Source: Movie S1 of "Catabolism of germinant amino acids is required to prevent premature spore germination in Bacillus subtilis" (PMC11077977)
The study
The authors ask how the breakdown of amino acids that can also act as germination signals affects spores during and after their formation. They compare wild-type B. subtilis (strain PY79) with mutants lacking amino acid-degrading enzymes, germinant receptors, or both.

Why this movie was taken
It is the wild-type reference (alanine dehydrogenase present, Ald+) for matching movies of mutants. Cells were grown for 24 h in S7-50 minimal sporulation medium, loaded into a CellASIC microfluidic chip and kept in their own spent medium, which was flowed for 8 h and then stopped. Single panel, phase contrast, no fluorescent marker. Spores with low water content look bright; spores with higher water content look dark. At loading, most developing spores are still inside their mother cells. One picture every 5 min for 56 h; movie at 30 frames per second. The file has about 338 distinct images among 676 frames, so the step between distinct images is unsure. No clock or scale bar is visible in the two frames checked.

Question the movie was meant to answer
What happens to wild-type cells and spores, including spore brightness, during prolonged incubation in their spent medium?

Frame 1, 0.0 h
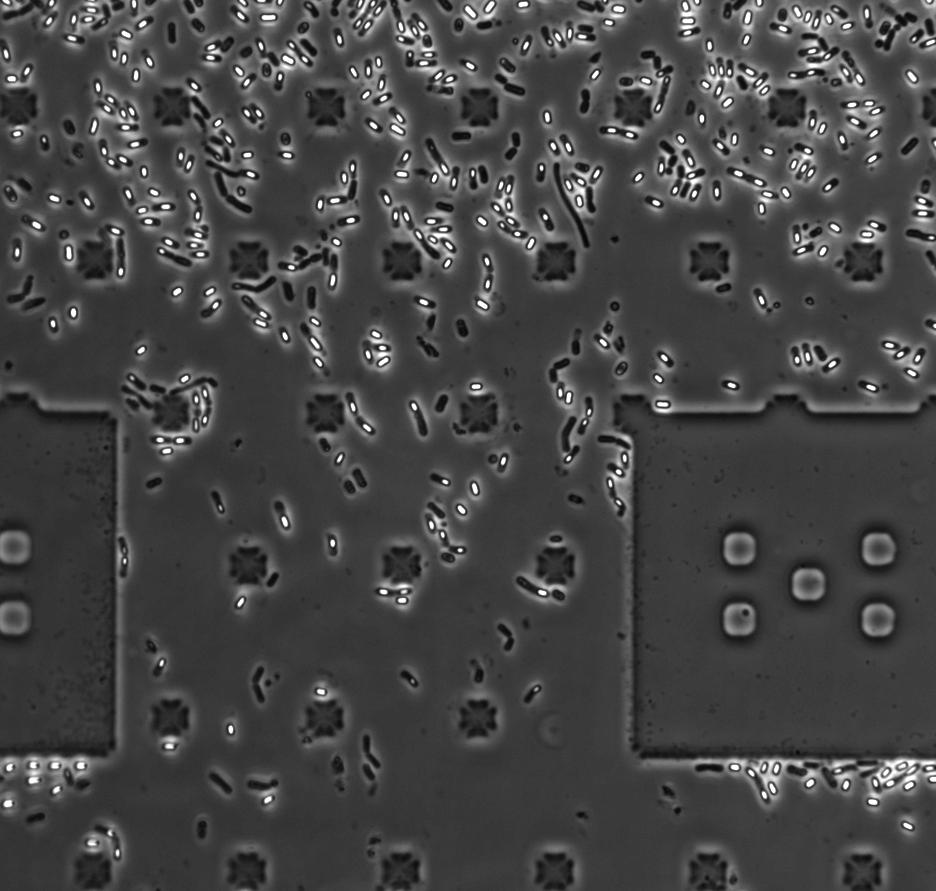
These *B. subtilis* cells have been starved into sporulation and are caught late in that program. Each sporulating cell divides asymmetrically, and the larger mother cell engulfs the smaller forespore, builds cortex and coat around it, and supplies it with calcium-dipicolinic acid, which displaces core water. The dehydrated core refracts strongly, so phase brightness reports low water content. The mother cell normally lyses afterward and frees a dormant spore.

Dormancy is reversible: in other work, L-alanine triggers germination through the GerA receptor, causing the spore to lose dipicolinic acid, take up water and turn phase-dark. Alanine dehydrogenase (Ald) converts L-alanine to pyruvate and ammonia, so it could keep this signal low around and inside developing spores. The movie tests whether Ald+ spores stay dehydrated in their own spent medium.

At loading, many dark mother cells still hold a single phase-bright forespore, often toward one pole, so core dehydration is already well advanced while lysis is incomplete. Other bright spores appear free or retain only a thin mother-cell remnant. Dark rods and one long filament show no bright forespore; they may be non-sporulating or at an earlier stage. A few small, dark oval bodies could be hydrated spores or cell remnants, which one frame cannot distinguish.

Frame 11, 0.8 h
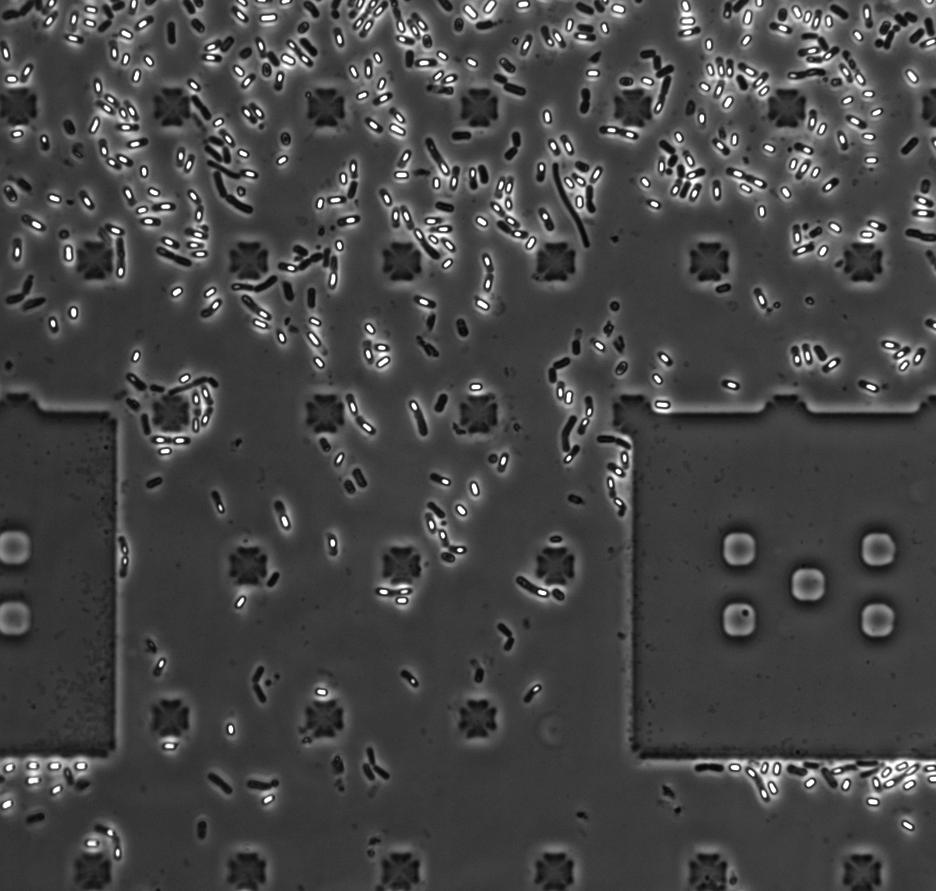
Mother-cell lysis continues while a few immature forespores lose their dehydrated state inside intact mother cells. In the loose group to the right of the upper posts, several spores that were edged by a dark mother cell are bare by 0.8 h and have shifted or turned. This fits the last step of sporulation: in other work, mother-cell autolysins break down the wall and free the spore. Flow of the spent medium also moves spores, so not every shift marks a release.

Free spores hold their brightness, but small forespores in a few dark cells near the right edge do not. One in a short rod and one at the end of a bent chain turn dark between about 0.5 and 0.8 h, and one of two in a paired cell dims over the same time. The cells around them stay dark and whole, so lysis is not the cause. Their cores have probably taken up water before maturing, either by premature germination or because cortex and dipicolinic acid were incomplete; brightness alone cannot separate these.

About a third of the bright spores still have a dark cell body at one pole, so release is asynchronous. The dark rods and the long filament neither elongate nor divide noticeably.

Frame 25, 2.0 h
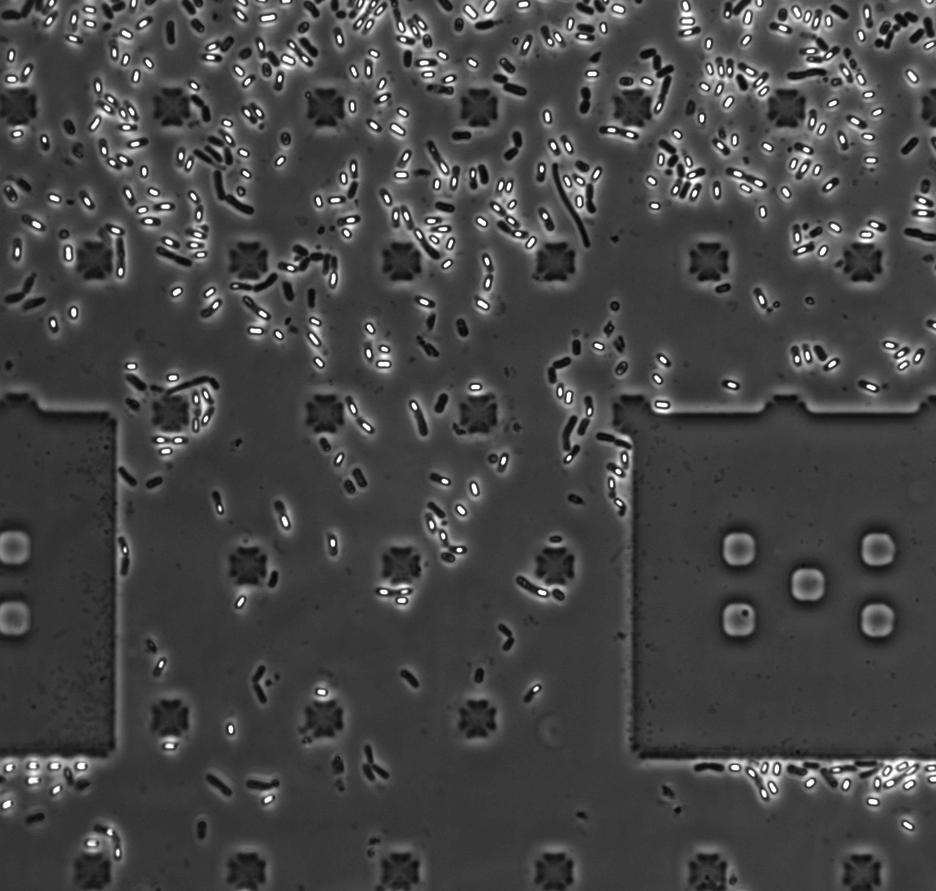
Most spores stay dehydrated and dormant, while a few more forespores lose their low water content inside their mother cells. In the sparse lower region, a mother cell holds a small bright forespore until about 1.0 h, and by 1.3 h the whole rod is dark without having moved. In the paired cell near the upper right post, the second forespore darkens by 1.0 h, shortly after the first. Because the mother cells stay intact, and a cell that keeps its place is unlikely to have hidden the body by rolling, premature core rehydration is the likeliest reading. An incomplete cortex or an early germination response could each produce it.

Elsewhere the population loosens. Below the central chain and in a nearby small cluster, bright spores turn or separate from their neighbours; medium flow could carry loose cells this way, so these movements alone do not prove release. About a third of the bright spores still have a dark body at a pole, so release is slow.

Beside the upper-left post, a dark rod without a spore fades and is gone by 2.0 h, consistent with lysis. The filament shows no clear growth. There is no population-wide loss of brightness, and these data cannot yet attribute dormancy to Ald.

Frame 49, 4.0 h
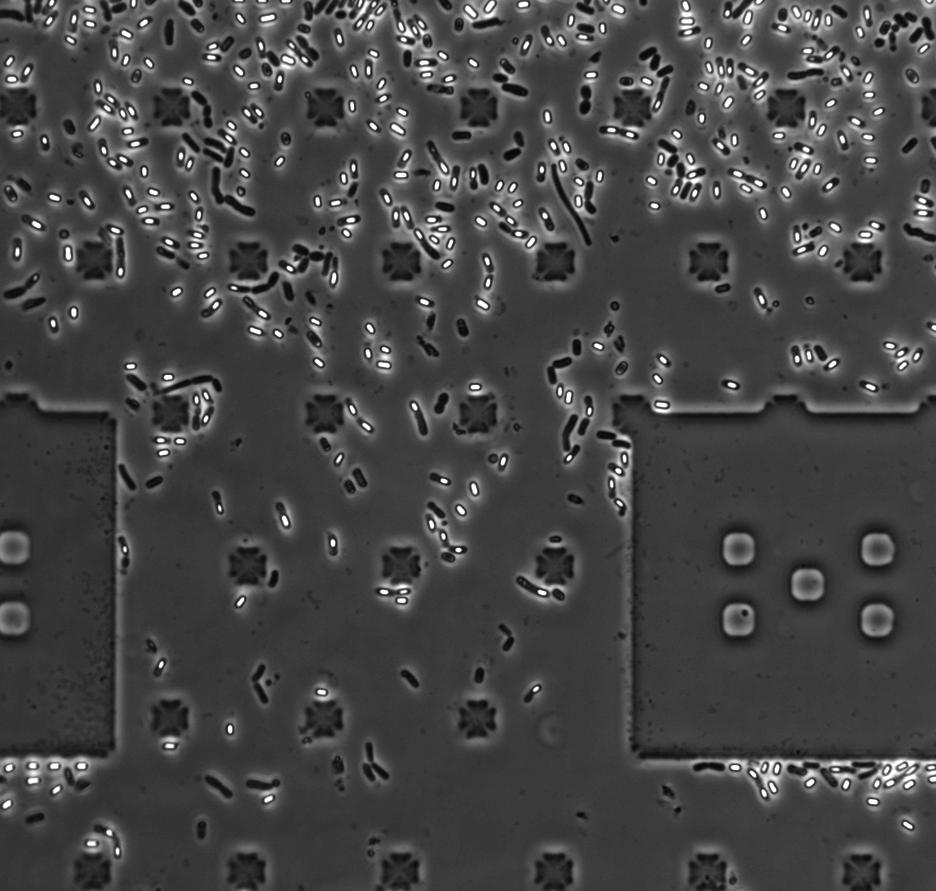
A small minority of free spores now leave the dormant state, while some non-sporulating cells begin to grow. A spore in the column below the central chain turns dark in place by about 3.0 h, and two others near the upper corners do so between about 3.7 and 4.0 h. Each keeps its position and outline, as expected when a core loses dipicolinic acid and takes up water; damage could look the same. Nearly all other spores stay bright.

Sporulation is also still advancing in places. In the chain beside the post left of centre, a faint forespore brightens from about 2 h and is fully bright by about 3.5 h, so its core has just dehydrated.

In the loose group above the central open area, a dark rod next to bright spores loses its contrast over roughly the first hour, suggesting lysis. The chains around the left-hand post and below the upper-left post gain dark area, the latter by about 30%, and bulge at new constrictions, so some starved cells have resumed growth, perhaps on nutrients from the medium or lysed neighbours. Another dark rod becomes clearly two-lobed and swells, probably daughters separating, with the rounding hinting at a weakened wall. The long filament does not elongate. Fewer spores, about a quarter, still have a dark body at a pole.

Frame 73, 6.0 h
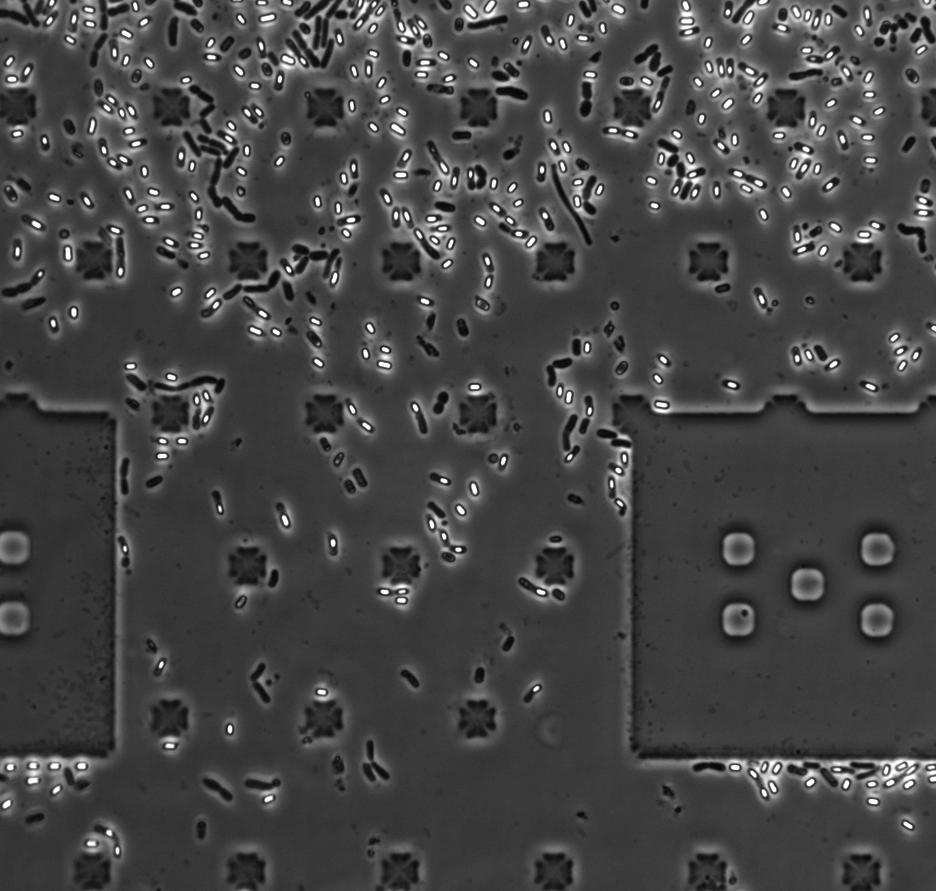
A small minority of spores keep leaving dormancy, while some vegetative cells clearly grow. In the column of spores left of the central filament, the lowest one stays bright until about 5.3 h, dims, and is dark by 6.0 h without leaving its place. Three other free spores, two of them in the sparser area below, also darken in place. This fits loss of dipicolinic acid and core rehydration during germination; damage that lets water in could look the same, and I see no outgrowth from these spores to settle it. Ald therefore does not keep every spore dehydrated, though the trigger is unknown.

Forespores move in both directions. The one that matured in the chain beside the post left of centre goes dark between about 4.5 and 5.0 h, while one in a rod near the left edge turns from dark to fully bright, so dehydration is still being completed in late cells.

Near the upper posts, a smooth dark rod turns granular and fades, consistent with lysis that leaks its contents. The chains around the left-hand post and below the upper-left post lengthen, kink and show new constrictions in place, so they are growing and dividing slowly, probably on nutrients in the flowing medium or from lysed cells. The long central filament does not lengthen. By now about a fifth of the bright spores still have a dark cell body at a pole.

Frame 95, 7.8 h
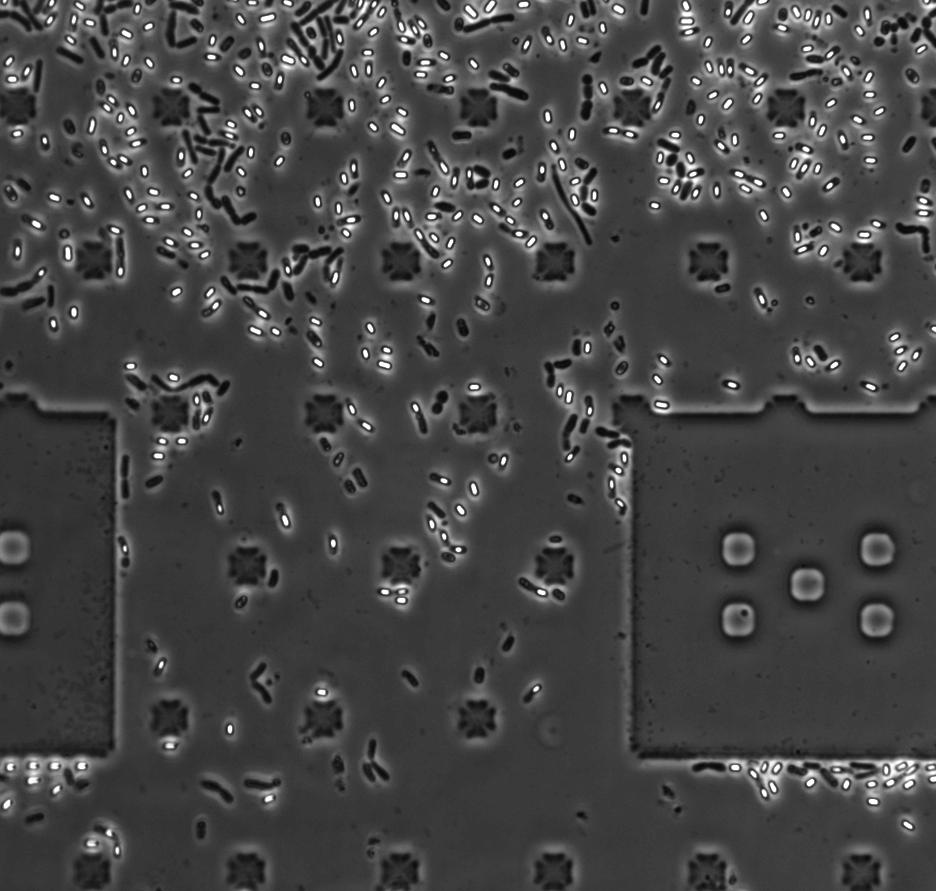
Nearly all the spores stay dormant while a minority of vegetative cells keep growing and dividing slowly. One more spore, beside the left-hand post, turns dark in place at about 6.8 h; the other spores I can follow stay phase-bright, so the scattered darkenings have not become a wave of germination. The spore that darkened at the bottom of its column stays dark in place and grows no rod: its core has not dehydrated again, and it has either stalled after germination or been damaged.

The dark chain over the left-hand post buckles further and kinks at several points, as expected when cells lengthen between anchored ends and daughters part at septa. A bent chain at the right edge also lengthens at its free end, and the dark area of these groups rises through the interval. These cells did not sporulate and may be living on nutrients in the spent medium or leaking from lysed neighbours. A separate rod that joins the bent group near the left edge appears at full length, so it probably drifted in. The long filament does not lengthen, so growth is uneven. Mother-cell lysis has gone far: fewer than one bright spore in five still has a dark body at a pole.

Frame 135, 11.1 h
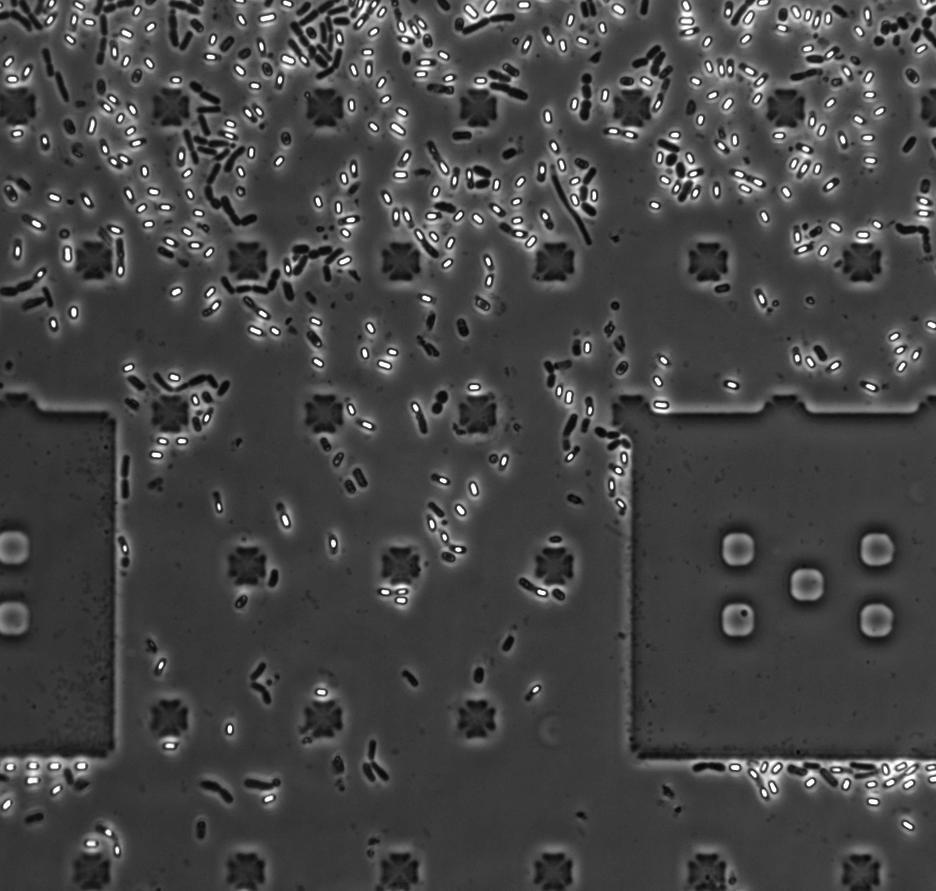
Vegetative growth comes to a halt close to the stated 8 h flow stop, while the dormant spores stay almost unchanged. The chain at the right edge and the chain over the left-hand post, which had been lengthening until about 8 h, keep the same size from then to 11.1 h. Loose spores also largely stop shifting after about 8.7 h. Growth that ends this close to the loss of fresh medium suggests that the cells depended on supply, of nutrients or perhaps oxygen, although exhaustion for another reason is possible.

Nearly all the bright spores I can follow, free or enclosed, keep their brightness, so their cores remain dehydrated. Without flow, amino acids leaking from lysed cells could build up locally, but either L-alanine stays too low, as Ald activity could ensure, or these spores respond poorly to it. The few hydrated spores, including the one at the bottom of its column, remain dark and grow no rod.

Lysis continues in scattered cells: a dark rod below the left-hand post fades to a granular remnant, consistent with envelope failure and loss of cytoplasm. The long filament neither grows nor divides. Only about one bright spore in seven still has a dark body at a pole. Additional rods at the upper left by 11.1 h could have grown or drifted in.

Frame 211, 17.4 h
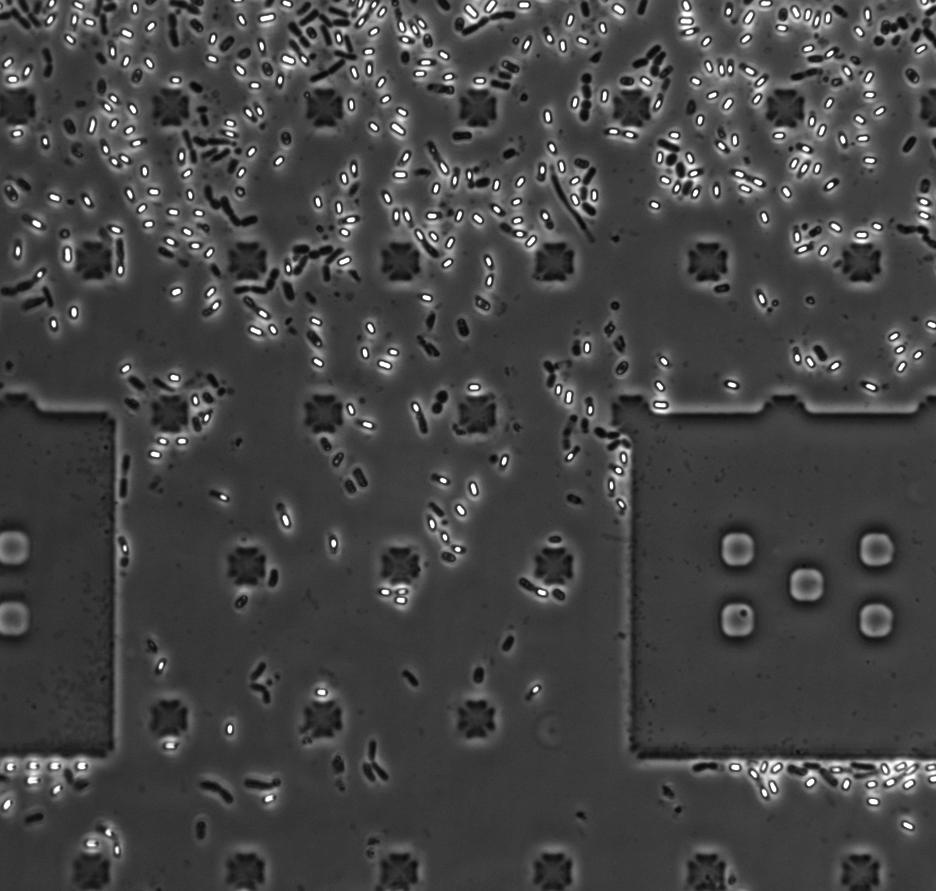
Vegetative cells are now dying by lysis faster than before, while the spores beside them stay dormant. The buckled chain around the left-hand post remains dark and continuous until about 15.7 h; its middle cells then fade from 16.0 h to granular remnants, while cells at both ends stay dark at 17.4 h. Part of the chain near the upper-left post had already faded by about 14.3 h, and the chain just below it loses its end cell. Starvation probably drains the membrane energy that restrains autolysins; prophage activation or sporulation toxins are alternatives. Because some chain-mates survive beside those that fail, each cell seems to reach its own breaking point.

Bright spores beside the lysing cells keep their brightness, so any nutrients released nearby, now without flow, do not visibly trigger germination. Ald could be removing L-alanine, but the mutant is needed to test this. Toward its lower end, the long filament loses contrast between about 11 and 14 h while the rest stays dark. That pattern fits leakage from one compartment, which would mean that the filament is divided by septa. The chains that grew while medium flowed are among those now breaking down, so their growth was not sustained.

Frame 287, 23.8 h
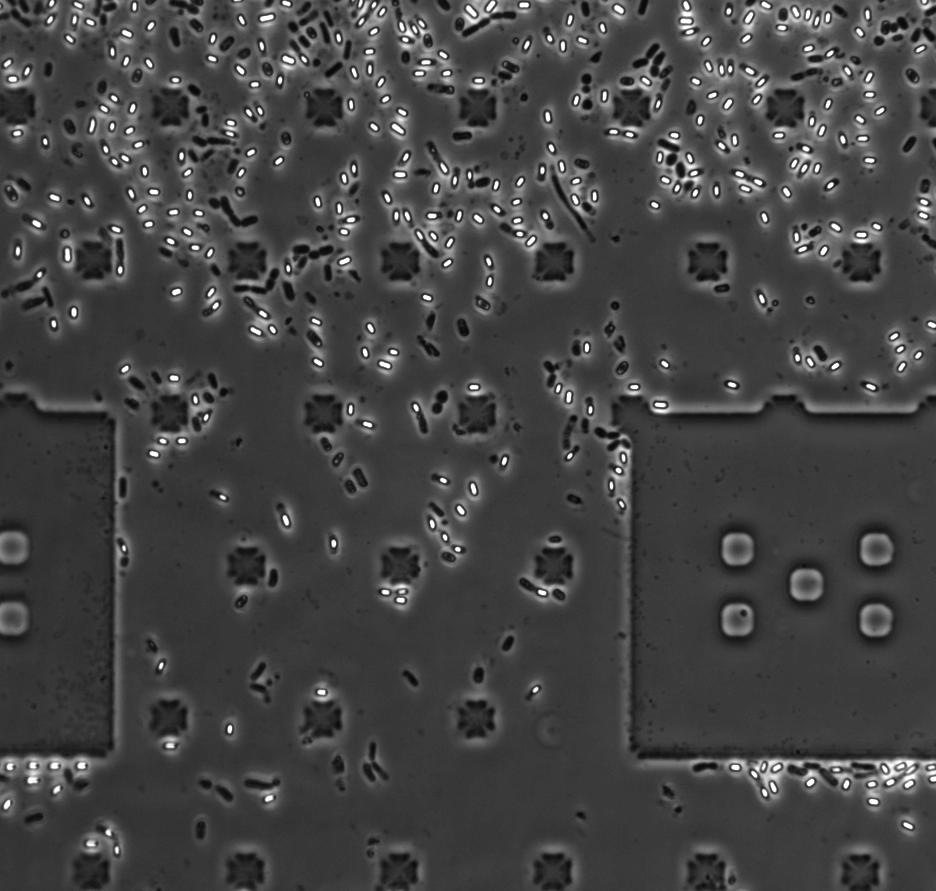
Scattered vegetative cells keep lysing one by one, while the spores beside them hold their dehydrated state. Above the central posts, a dark rod keeps its contrast until about 20 h and is reduced to granules by 20.5 h. Another, beside the long filament, fades at about the same time. Chains lose single cells: the upper end of the one near the left-hand post disappears, and the upper of two rods along the left chamber wall breaks down between about 20 and 22 h. The bent chain at the right edge loses most of its cells. Neighbours in a chain often survive, which supports the idea that each cell reaches its own autolytic threshold.

The long filament stays dark through its middle, but its upper end now also loses contrast, by about 21 h, so it too may be failing one compartment at a time. Only about one bright spore in nine still has a dark body at a pole; the mother cells that remain have outlasted many vegetative neighbours. I see no new germination or outgrowth, though lysis probably keeps adding amino acids to the still medium. That fits L-alanine breakdown by Ald, but low germinant release or weak spore responsiveness would look the same.

